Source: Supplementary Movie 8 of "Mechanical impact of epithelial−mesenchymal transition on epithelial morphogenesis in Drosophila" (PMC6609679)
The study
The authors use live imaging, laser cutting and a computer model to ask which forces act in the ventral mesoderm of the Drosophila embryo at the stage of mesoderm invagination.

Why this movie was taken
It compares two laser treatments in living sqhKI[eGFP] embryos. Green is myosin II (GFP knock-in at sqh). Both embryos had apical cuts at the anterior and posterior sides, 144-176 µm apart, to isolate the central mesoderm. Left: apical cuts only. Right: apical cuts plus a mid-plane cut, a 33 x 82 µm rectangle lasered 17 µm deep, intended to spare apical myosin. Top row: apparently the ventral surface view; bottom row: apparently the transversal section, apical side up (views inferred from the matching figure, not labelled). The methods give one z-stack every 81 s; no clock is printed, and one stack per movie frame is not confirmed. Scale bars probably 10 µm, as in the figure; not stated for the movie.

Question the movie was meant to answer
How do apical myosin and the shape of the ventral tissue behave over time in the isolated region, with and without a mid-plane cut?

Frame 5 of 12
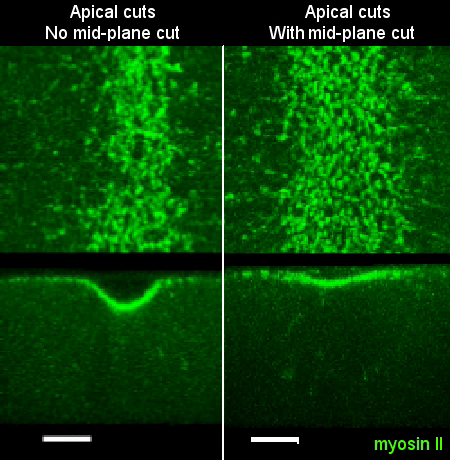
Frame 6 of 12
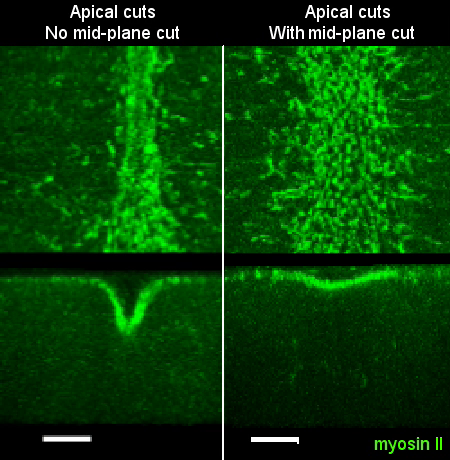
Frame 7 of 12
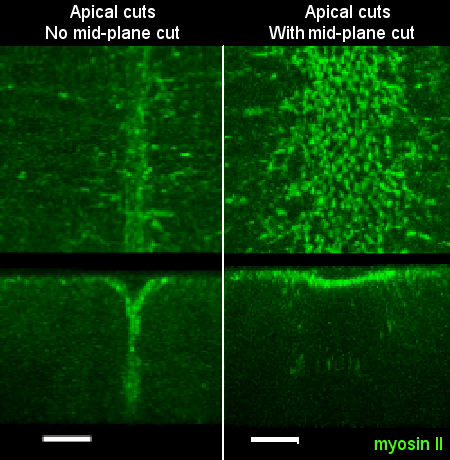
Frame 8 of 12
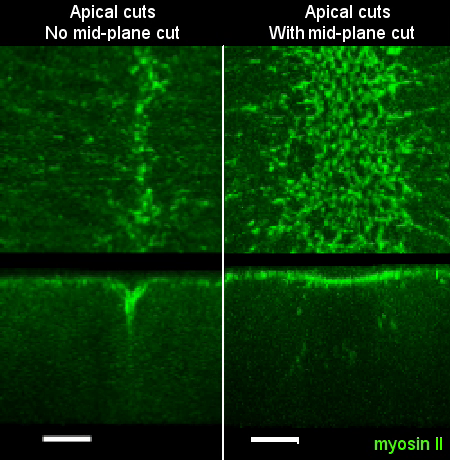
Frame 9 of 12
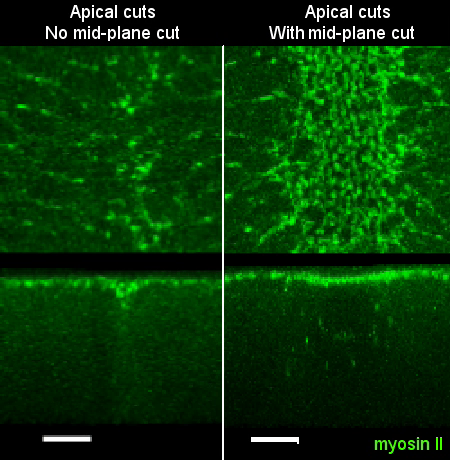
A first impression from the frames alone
The sag starts to reverse in the same frame that the deep myosin row appears. Seen: the sag peaks near 2 µm in frame 6 (bars assumed 10 µm), is slightly shallower in frame 7 when the deep row first shows clearly, and keeps receding. Established: bending needs apical and basal sides of cells to differ in area. Inference: myosin gathering at the cut margin may act as a new contractile lower surface that cancels apical wedging, so the sheet would be actively flattened rather than just lacking a link. Elastic recoil, pull from neighbours and weakening apical myosin remain equally possible, and the coincidence rests on one embryo.

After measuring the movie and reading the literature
Shallow dent flattens as deep myosin spots rise
In the one laser-cut fly embryo shown, a shallow 2-micrometre dent forms and then flattens while separate deep spots of the motor protein myosin, present before the dent stopped growing, come to lie ever nearer the surface; what causes the flattening is untested.

The tests that would settle cause cannot be run here: no membrane marker, no ablation of the spots, and no other treated embryo in the movies. Everything about the reversal rests on 1 of 1 embryo.

When ventral cells of the fly embryo constrict their apices, the surface dents and then folds inward. In this embryo, cut repeatedly at mid-depth, the dent forms but the fold does not. The first reader saw the dent turn back in the same frame that a deep myosin row appeared, and proposed that the row flattens the sheet.

The dent and its loss are real: about 2.1 µm at frame 6 and 0.5 µm by frame 12, with two estimators agreeing. The frame 6 to 7 drop is within error. The coincidence fails: deep spots are on the left flank at frame 4 and centrally at frame 5, before the peak; only their line-up is first clear in frame 7. The nearest central spot then goes from about 21 µm below the apex to 10 µm at frame 10, linked by eye; some other spots stay deep.

The row is not clearly a contractile surface: 46 of 59 spots are taller than wide and none is wider than 2.6 µm. The array narrows slightly in frames 8-10 and then does not stay narrow. The one uncut embryo of Movie 4 has deep puncta in 9 of 9 sampled frames from the curved stage on and still invaginates. One cut cable in Movie 7 leaves an apical stump. Cutting alternates with imaging for 10-20 cycles. I favour, at about 45%, severed lateral myosin shortening upward while an elastic dent relaxes.

Evidence against me: the paired control has fewer deep spots in most frames, which favours wound myosin (about 30%); Movie 4 depths show no steady rise (weak); and the Movie 7 stump moves far less. Flank pull may contribute; apical widening was not resolved.

The source paper pictures the flat end state in Fig. 6f, but the passages read do not discuss reversal or deep spots; Supplementary Fig. 3, Fig. 5 and Fig. 9 were not viewed. Nearest opened papers: early loss of contractility makes the indentation disappear (PMC8896829), and sustained basal myosin blocks folding (PMC6276876). What is left as new is the upward shift of deep spots in one embryo, a caveat on what a mid-plane cut does. Active flattening is not supported.

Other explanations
1. New contractile lower surface actively flattens the sag (first reader): about 12%. For: spots lie under the sag, and are most abundant during flattening; spread of the array falls slightly from 8.1 to 6.5 µm in frames 8-10, though it is 7.6 in frame 7 and 7.8-8.1 in frames 11-12; sustained basal myosin blocks folding in PMC6276876. Against: spots begin 1-2 frames before the peak; no continuous band (widest spot 2.6 µm). Spot area against next sag change gives Spearman -0.82 (n = 11 steps, 1 embryo), but both are smooth trends, so it does not show cause. Needed and not possible: ablating the row, a membrane marker, more embryos.
2. Wound or repair myosin on cut cell ends, with sealing and shortening of the apical halves but no flattening role: about 30%. For: spots at the cut depth, moving up, and scarcer in the paired control in most frames. Against: puncta in the uncut Movie 4, and 153 px in the control at frame 4. Overlaps with the best explanation.
3. Flanking ectoderm pull or weaker apical myosin flattens the sheet: a likely contributor, about 8% as the sole account. Flank cables are visible from frame 9, after the turn. Centre/flank apical ratio peaks at frame 5 (1.75) and falls to 1.06, partly because flanks brighten. Apical width is flat within error (21.1±1.6 at frame 6, 24.0±2.0 at frame 7).
4. Bleaching, debris or focus drift: about 5%. Sag is measured against flanks in the same frame; moving debris is not excluded for the spots.

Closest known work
Nearest for the dent being lost: PMC8896829 (Guo 2022, opened, passages): acute actomyosin inhibition early in constriction makes the indentation disappear, later it does not. Differs: optogenetic, apical myosin lost, no cut.
Nearest for the proposed mechanism: PMC6276876 (Krueger 2018, opened, passages): sustained basal myosin blocks invagination or, when late, inhibits shortening and folding. Differs: true basal surface, uncut cells; reversal of a dent not seen in the passages read.
PMC6609679 (source, opened, passages): same experiment, failed folding and flat end picture.
PMC5693868 (opened, passages): Brd furrow unfolds as ectodermal myosin rises; later and deeper.
PMC9081377 (opened, passages): lateral ectoderm affects the transition to invagination.
PMC9187723, PMC3325263, PMC11586522: abstracts only.
Left as new: in 1 embryo, deep myosin spots that come to lie nearer the apex over frames 5-12 of a mid-plane-cut embryo. Not found in what I read; the search was limited.

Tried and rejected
Apical band re-expansion with flattening: one measure suggested it (20.4 to 22.3 µm), but it is within bootstrap error. Apical myosin loss as a clean cause: confounded by bleaching and flank brightening. Spot area against sag correlation: smooth trends in one embryo. Narrowing of the deep array as a sign of contraction: small and not kept up. Movie 4 surface segmentation was unreliable (negative sag in some frames), so its depths are weak evidence and only counts and images are leaned on. Searches for repair myosin at sub-apical cuts in this tissue gave general wound papers and no match.

